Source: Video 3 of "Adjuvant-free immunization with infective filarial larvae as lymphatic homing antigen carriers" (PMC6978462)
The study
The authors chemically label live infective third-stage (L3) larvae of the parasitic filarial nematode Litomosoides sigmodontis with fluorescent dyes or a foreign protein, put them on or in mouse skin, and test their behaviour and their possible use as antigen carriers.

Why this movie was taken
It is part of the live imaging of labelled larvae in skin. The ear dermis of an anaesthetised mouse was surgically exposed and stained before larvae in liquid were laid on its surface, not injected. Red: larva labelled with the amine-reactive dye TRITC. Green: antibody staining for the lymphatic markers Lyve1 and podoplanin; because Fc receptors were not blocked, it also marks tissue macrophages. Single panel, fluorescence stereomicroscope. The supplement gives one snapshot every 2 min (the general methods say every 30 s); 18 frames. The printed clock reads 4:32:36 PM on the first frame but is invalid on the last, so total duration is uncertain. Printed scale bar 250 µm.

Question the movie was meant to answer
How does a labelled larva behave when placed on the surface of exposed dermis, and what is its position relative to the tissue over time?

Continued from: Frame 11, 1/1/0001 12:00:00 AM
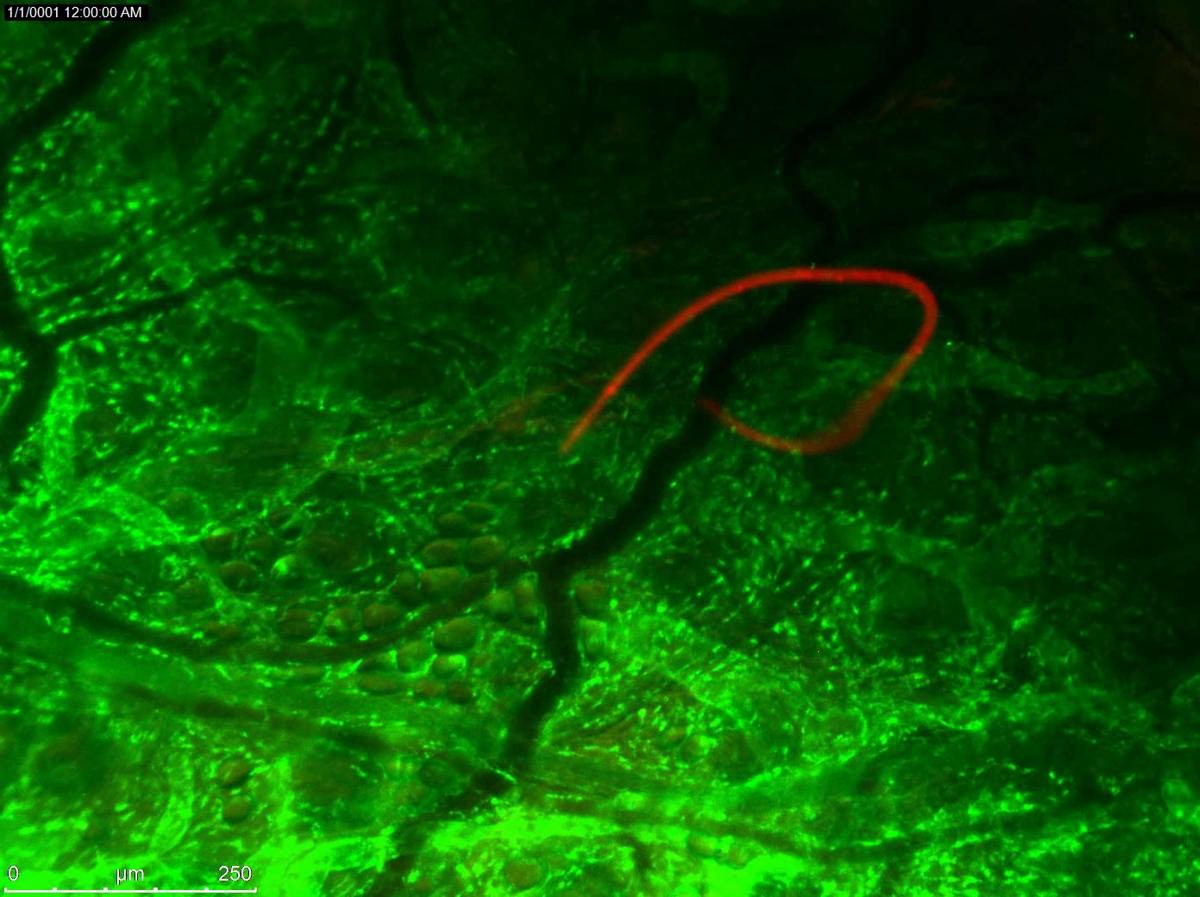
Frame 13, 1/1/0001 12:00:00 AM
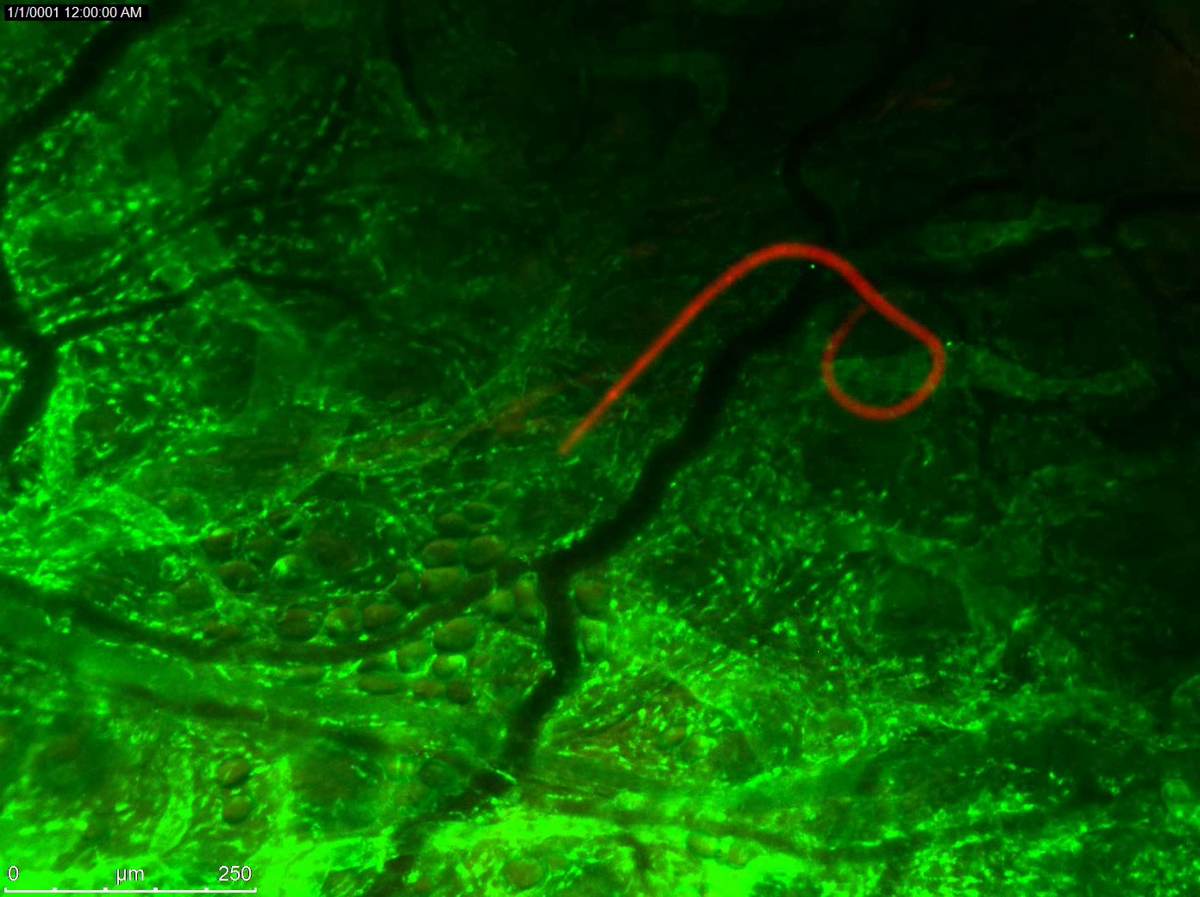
The larva is recoiling its free end, so the coil-and-release pattern continues. The free arm first folds into a narrow hairpin with a counter-bend behind its tip, while the tip stays near the vessel edge. That counter-bend then disappears as the tip sweeps back roughly 180 µm to meet or cross the body, closing a loop about 115 µm wide, looser than earlier coils. Muscles along the inner side of the loop have probably regained control from their opponents, although a slight opposite bend appears where the loop begins.

The dim, widened stretch has returned to normal width, so it was a passing sweep or lift, not lasting damage. The opposite tip stays put as the adjoining body straightens and turns slightly, preserving the pivot. With visible length near 0.75 mm and the tissue undisturbed, there is still no net travel or detectable entry. The invalid clock rules out speeds.

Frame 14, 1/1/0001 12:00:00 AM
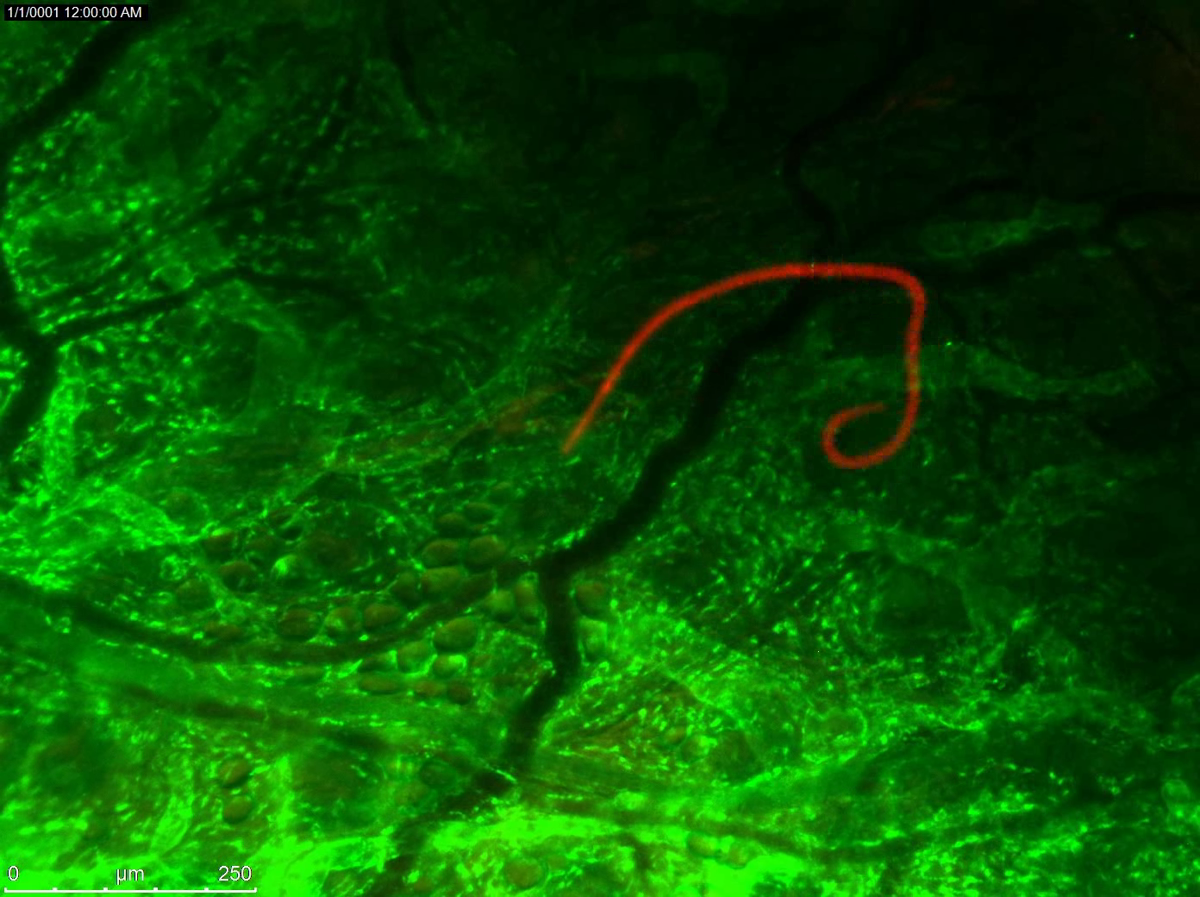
The larva is partly releasing its loop while splitting one broad curl into two bends. The tip pulls about 100 µm away from the body it had met or crossed and now hangs inside a tighter, open hook. Behind the hook, a nearly straight stretch leads to a sharp, almost right-angled bend, and the earlier counter-bend has gone. Contraction on the same side is probably now concentrated in two separate zones, with weaker activation between them.

This resembles the posture at 4:33:14, supporting a recurring motor pattern. The rear bend lies about 65 µm farther from the free tip than the loop's sharpest turn did, so bends may be passing toward the pivot, although new bending would look the same.

The long arm bows outward and turns about 10° at the pivot, yet that tip barely moves. Visible length remains near 0.75 mm and the tissue is undisturbed, so the larva still shows no net travel or detectable entry.

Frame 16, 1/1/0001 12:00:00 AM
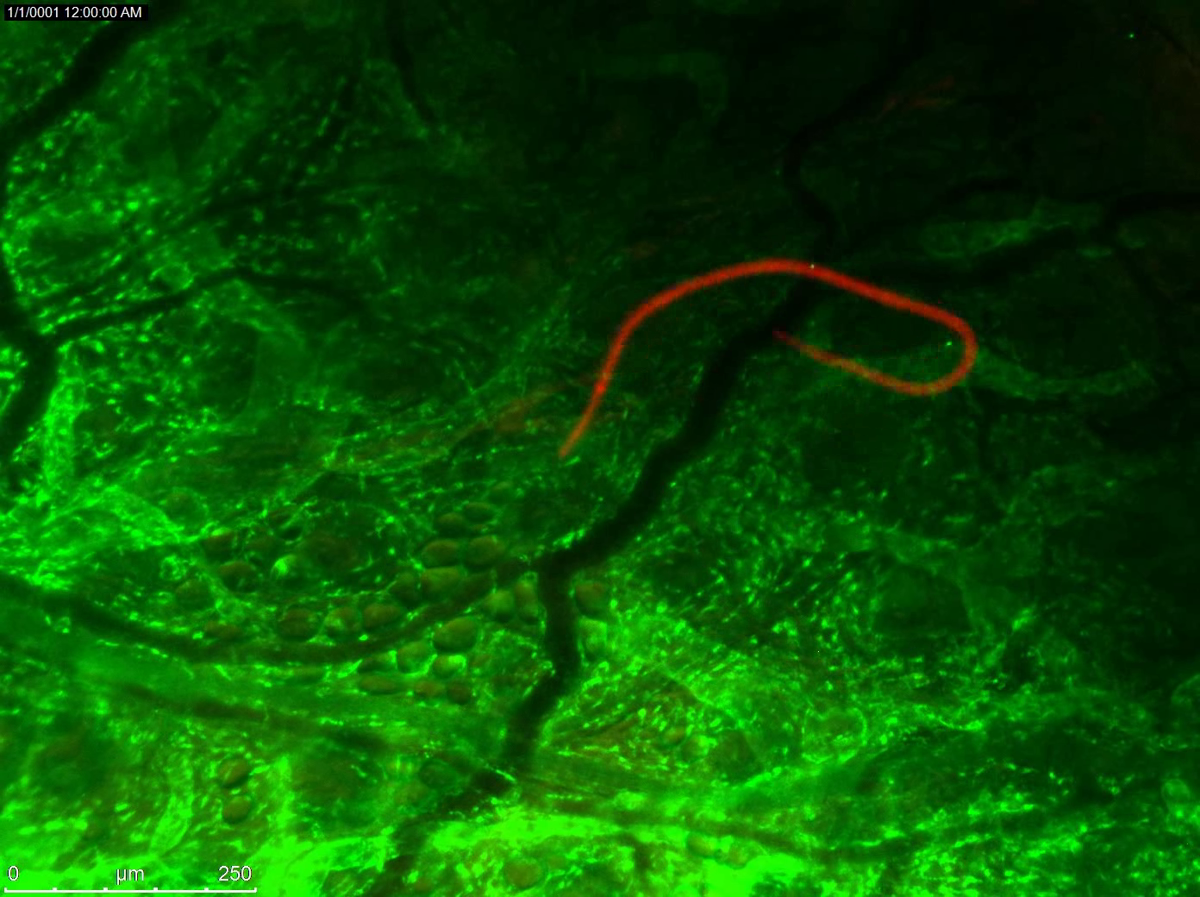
The larva first breaks its hook into an S, then swings its free end into a hairpin. Behind the tip, curvature reverses completely and then flattens, so opposing muscles there probably took over briefly before relaxing or being overpowered. The tip moves about 70 µm, then sweeps roughly 190 µm until it overlies the vessel, without meeting its own body. Meanwhile the main sharp bend persists but shifts about 80 µm toward the free tip over the interval, opposite to its last shift. Snapshots this sparse cannot separate a travelling bend from freshly made ones.

The outer free arm is slightly dimmer than before but no wider, so it may have lifted or tilted a little. Antibody signal overlapping it does not show that tissue covers it.

Near the pivot, the long arm gains a shoulder and slight counter-bend, yet that tip shifts only about 5 µm. With visible length near 0.75 mm and tissue undisturbed, there is still no net travel or detectable entry.

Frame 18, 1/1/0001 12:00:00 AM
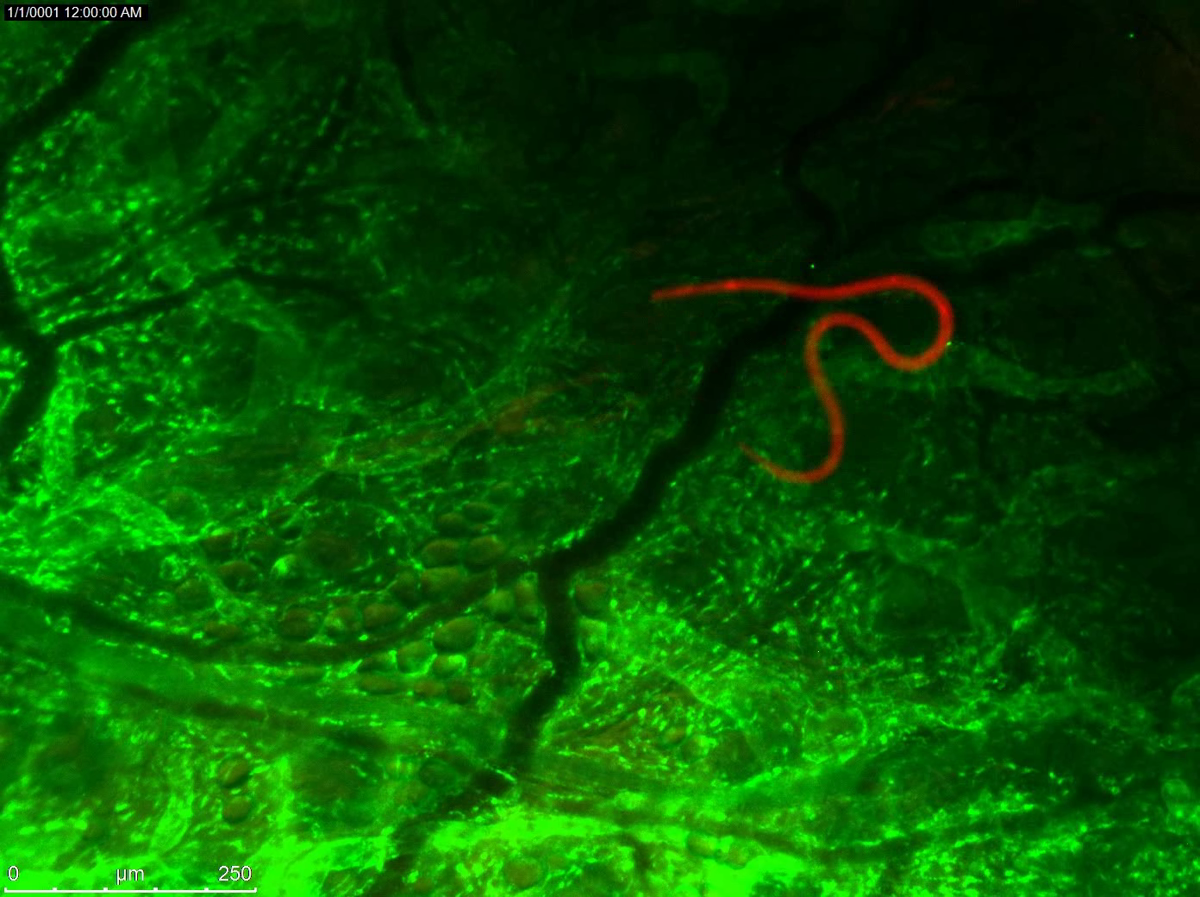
The larva stops pivoting and slides along its own track, so its long-held end comes free. First the whole long arm advances about 55–60 µm toward the main bend, its middle staying within roughly 10 µm of the line the body had occupied, and the held tip draws in about 40 µm. The larva then slides about another 120 µm along its track, around the main bend, while the trailing tip swings roughly 140 µm. The bend itself stays within about 35 µm of its place, so it has passed along the body toward the former pivot. This is how a nematode snakes forward or backs up, and it suggests the larva has now found some sideways grip, probably against the dermal surface.

Meanwhile the free end winds into a small hook, then opens and sweeps about 150 µm, leaving alternating bends that dorsal and ventral muscles probably make in turn. A bright spot on the body stays about 75–80 µm behind the freed tip and visible length is 0.73 mm, within its earlier range, so no hidden segment emerges. This favours loose adhesion, a shallow catch or weak local bending over deep lodging.

The body's centre shifts only about 40 µm, because the leading part folds up as the rear slides in. The dermis shows no visible displacement, and there is no detectable entry.

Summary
The labelled larva is a muscular, pressurised tube. Longitudinal muscles probably work in opposition against the cuticle, bending its roughly 0.75 mm body. From an open hook at 4:32:36, it formed an S by 4:32:40 and a spiral by 4:32:50, then opened by 4:32:59. It coiled again and carried alternating bends by 4:33:18. After that the clock is invalid, but the larva made another loop, hooks and hairpins without weakening visibly. All valid stamps are 4–5 s apart, so the stated 2 min or 30 s sampling does not fit this stretch.

One end swept widely while the other acted as a pivot, and the larva thrashed in place, consistent with surface liquid giving it little grip. In the last two intervals it changed behaviour: the body slid roughly 180 µm along its own track, around a bend that stayed nearly fixed, and the pivot tip came free, revealing no hidden segment. Vessels, probable macrophages and probable adipocytes stayed undisturbed throughout.

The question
The movie answers the question partly. It clearly shows that the TRITC-labelled larva remains motile: 4:32:36 to 4:32:50, 4:33:18 and the invalid-clock frames show repeated coiling and release, then a slide along its own track.

Its position is less certain. Coiling without displacing tissue, a stable visible length and the final release of the pivot favour the larva lying on the dermis. Wide sweeps alone do not settle it, because a larva injected into dermis in another movie of the study also swings widely with one end still. The study describes this movie as burrowing larvae entering the dermis; I saw no detectable entry, use of a lymphatic or sustained migration in these frames. Widefield imaging cannot exclude shallow contact or brief dipping, and overlap with stained bands does not show entry. One larva, without an unlabelled control, cannot show that labelling leaves behaviour normal or whether larvae penetrate later.

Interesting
1. The free end's closed coils all turn toward the same side of the body, despite brief reversals. This could reflect dorsoventral motor bias or the larva's resting orientation. I am moderately sure of the pattern, less of its cause. Fast imaging of many labelled and unlabelled larvae, in liquid and collagen, would test it.

2. One tip held its place for most of the movie, then released as the body slid away along its track. It might adhere, catch shallowly or simply bend weakly, and the late slide suggests the larva gained sideways grip. The hold and the slide are clear; the mechanisms are guesses. Confocal depth imaging and larvae on non-adhesive gel would separate these.

3. In the late slide the free end led, and the fixed bend passed along the body toward the former pivot. In C. elegans, bends run from head to tail during forward movement (PMC4277086). If this was forward movement, the free end is the head, but backing up would look the same, so I am unsure.

4. A bright spot stays about 75–80 µm behind the formerly held tip, even after it swings away, so it belongs to the larva. It could be dye at a body opening, such as the excretory pore or anus, a cuticle feature, or an internal structure, since this dye also stains the intestine. I am unsure which. High-resolution imaging against anatomical landmarks would tell, and would identify head and tail.

